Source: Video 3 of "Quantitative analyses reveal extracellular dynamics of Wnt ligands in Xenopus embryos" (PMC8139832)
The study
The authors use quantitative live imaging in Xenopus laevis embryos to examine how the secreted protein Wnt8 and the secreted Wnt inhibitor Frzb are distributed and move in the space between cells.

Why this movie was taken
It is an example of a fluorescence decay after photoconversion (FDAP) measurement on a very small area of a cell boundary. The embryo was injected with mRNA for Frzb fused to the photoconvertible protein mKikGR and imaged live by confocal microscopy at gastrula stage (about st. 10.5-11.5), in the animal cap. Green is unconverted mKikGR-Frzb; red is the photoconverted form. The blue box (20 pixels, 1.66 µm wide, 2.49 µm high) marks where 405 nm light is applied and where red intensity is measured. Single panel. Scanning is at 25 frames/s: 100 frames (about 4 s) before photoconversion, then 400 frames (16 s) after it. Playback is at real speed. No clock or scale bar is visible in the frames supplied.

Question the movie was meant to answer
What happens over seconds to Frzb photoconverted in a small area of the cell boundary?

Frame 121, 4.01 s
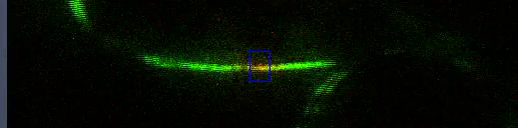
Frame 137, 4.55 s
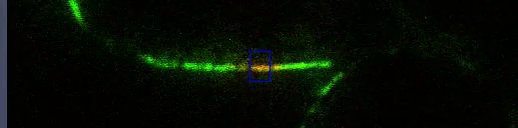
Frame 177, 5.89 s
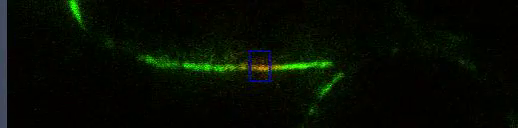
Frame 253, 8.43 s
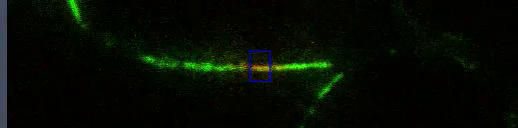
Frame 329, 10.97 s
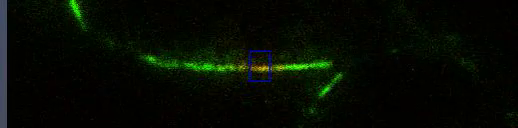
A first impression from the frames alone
Most visible converted Frzb stays in a segment under 2 µm long for 16 s, although the protein is secreted. Frames: converted mKikGR-Frzb appears in one step at 4.01 s. It is still distinct in the box at 20.00 s, at a little over half its starting level in my running measurements. No front travels along the contact and no converted protein stands out on neighbouring contacts. Established knowledge: a freely diffusing protein of this size should leave such a segment in well under a second, and earlier Xenopus work places Frzb on heparan sulfate clusters. Inference: most of the visible pool is docked or repeatedly recaptured, so the boundary stores Wnt antagonist locally. A sparse free fraction could carry the long-range activity unseen. This is the main answer the movie gives.

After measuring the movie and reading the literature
Most tagged Frzb lingers near its marking spot
In the one Frzb movie, protein lit up on a small stretch of cell contact mostly stays nearby for 16 seconds, but the lit zone is wider than the marked box from the start and broadens; the source paper already reports and plots this.

Frzb is a secreted Wnt antagonist. Moving freely, protein marked in a 1.66 µm box would be gone in a fraction of a second (inference). In the one Frzb movie supplied it is not. Red appears in one step, and after about 16 s the box holds 48-59% of it, depending on area and correction. Scan bleaching measured by the authors in fixed embryos predicts about 70%. Corrected retention is therefore 0.68-0.82. Repeated frames, saturation and drift do not explain it.

The tests that would settle the cause are missing: no secreted mKikGR control, no binding mutant and no heparinase FDAP, here or in the paper.

The claim of confinement under 2 µm fails. The box holds only 0.39 of the added red in the first scans, and the zone widens from 2.9 to 3.9 µm at half height. Left flank segments gain against bleaching (+5.7 and +6.0 units) by more than the creep seen on a remote contact (2.3); the far right gain is no larger than that creep, and the near right loses. None of eight Wnt8 flank segments gains more than 0.2. The wide start may be stray 405 nm light or movement during the pulse; the movie cannot tell.

Retention by binding is supported mostly by the paper: 40 Frzb and 21 fixed measurements, FCS, near-invisibility of secreted mVenus unless it binds heparin, and heparitinase sensitivity of boundary Frzb. Results against a simple docking story: in this movie a fit with no immobile fraction does as well as dissociation; the paper's own immobile fraction is 0.776 or 0.21 depending on model; secreted mVenus also has a slow component; and Wnt8 retention falls to 0.54 and 0.37 when green bleed-through is not subtracted, so 'most stays' is not secure for Wnt8 from these movies. Off-contact haze converts but is under a tenth of the box signal. Docked and rapidly recaptured protein cannot be separated. Storage of antagonist and long-range action by a free minority are untested.

The source paper states the main result, discusses Frzb's lateral spread, and plots this very movie, including its wide start and leftward shift (Figure 4 supplement 2C). Binding-limited mobility is also known for Noggins and Wnt8 in the same tissue. This is the movie's intended result with an overstated confinement. Only the left-right difference is undiscussed, and one movie cannot carry it.

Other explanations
1. Slow effective diffusion with rapid rebinding rather than long docking (about 45% as the better kinetic form within the binding explanation). For: flank gain on the left and broadening, the paper's fit and its phrase 'effective diffusion-like'. Against: the right near flank falls, and no clear gain on the far right. Compatible with the finder's 'repeatedly recaptured'.

2. Retained signal is intracellular or out of focus (about 5% as main cause). For: haze 18-35 px off the contact turns red in one step, about 1.5 to 4-5, and does not decay. Against: this is under 10% of the contact signal in the box. Protein close under the membrane cannot be resolved.

3. Decay is bleaching only, nothing moves (about 5%). For: bleaching explains 30 of the roughly 41-52% raw loss, and the bleach-corrected total red without bleed-through correction is nearly constant (2968 to 2909). Against: box and right flank fall below, and left flank rises above, what bleaching gives. A slight tilt or focus change could mimic part of the left-right difference. In the paper, live Frzb falls faster than fixed.

4. Wide initial halo: free Frzb that moved during the 405 nm pulse, or stray 405 light. Undecided. Stray light: haze converts too, and flank green jumps at the pulse. Movement: the halo is smaller in 2 of 2 Wnt8 movies, but those are puncta or lack a continuous lit contact beside the box. The Methods passage read gives no pulse length.

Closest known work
Nearest: PMC8139832 (source, opened): same movie, measurement and conclusion. Nothing is left as new except the undiscussed left-right difference, which its supplement already plots.
- PMC5719454 (Mii 2017, opened): Frzb on N-acetyl-rich heparan sulfate clusters at Xenopus boundaries, reduced by heparitinase, few intracellular puncta. Same anchor; no seconds-scale mobility in the passages read.
- PMC4789793 (Noggin4, opened): FRAP in single intercellular spaces of Xenopus ectoderm; Noggin1, Noggin2 and Wnt8 kinetics need adsorption, Noggin4 diffuses freely. Same tissue and idea, other proteins.
- PMC9569377 (Nodal/Lefty, opened): single-molecule binding of ten to twenty seconds at zebrafish interfaces. Similar time scale, other ligands.
- PMC7725503 (Wnt3; not opened, abstract) and PMC7371957 (review; not opened, abstract).

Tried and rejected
- Checks used a row band off the contact in the main movie; those Video 3 profiles are discarded and redone in checks.
- The automatic box for Video 1 in a check was too wide; checks replace it.
- Bleed-through-corrected flank gains (about twofold) are not relied on: the same correction makes a remote contact rise from 0.9 to 6.9.
- The a check dissociation fit (immobile 0.86, koff 0.26 per s) is not robust: without bleed-through correction the same movie gives 0.69 and 0.09 per s.
- Model comparison within this movie did not decide.
- A search for KikGR photoswitching gave no direct result; the reading of the green jump stays inference.

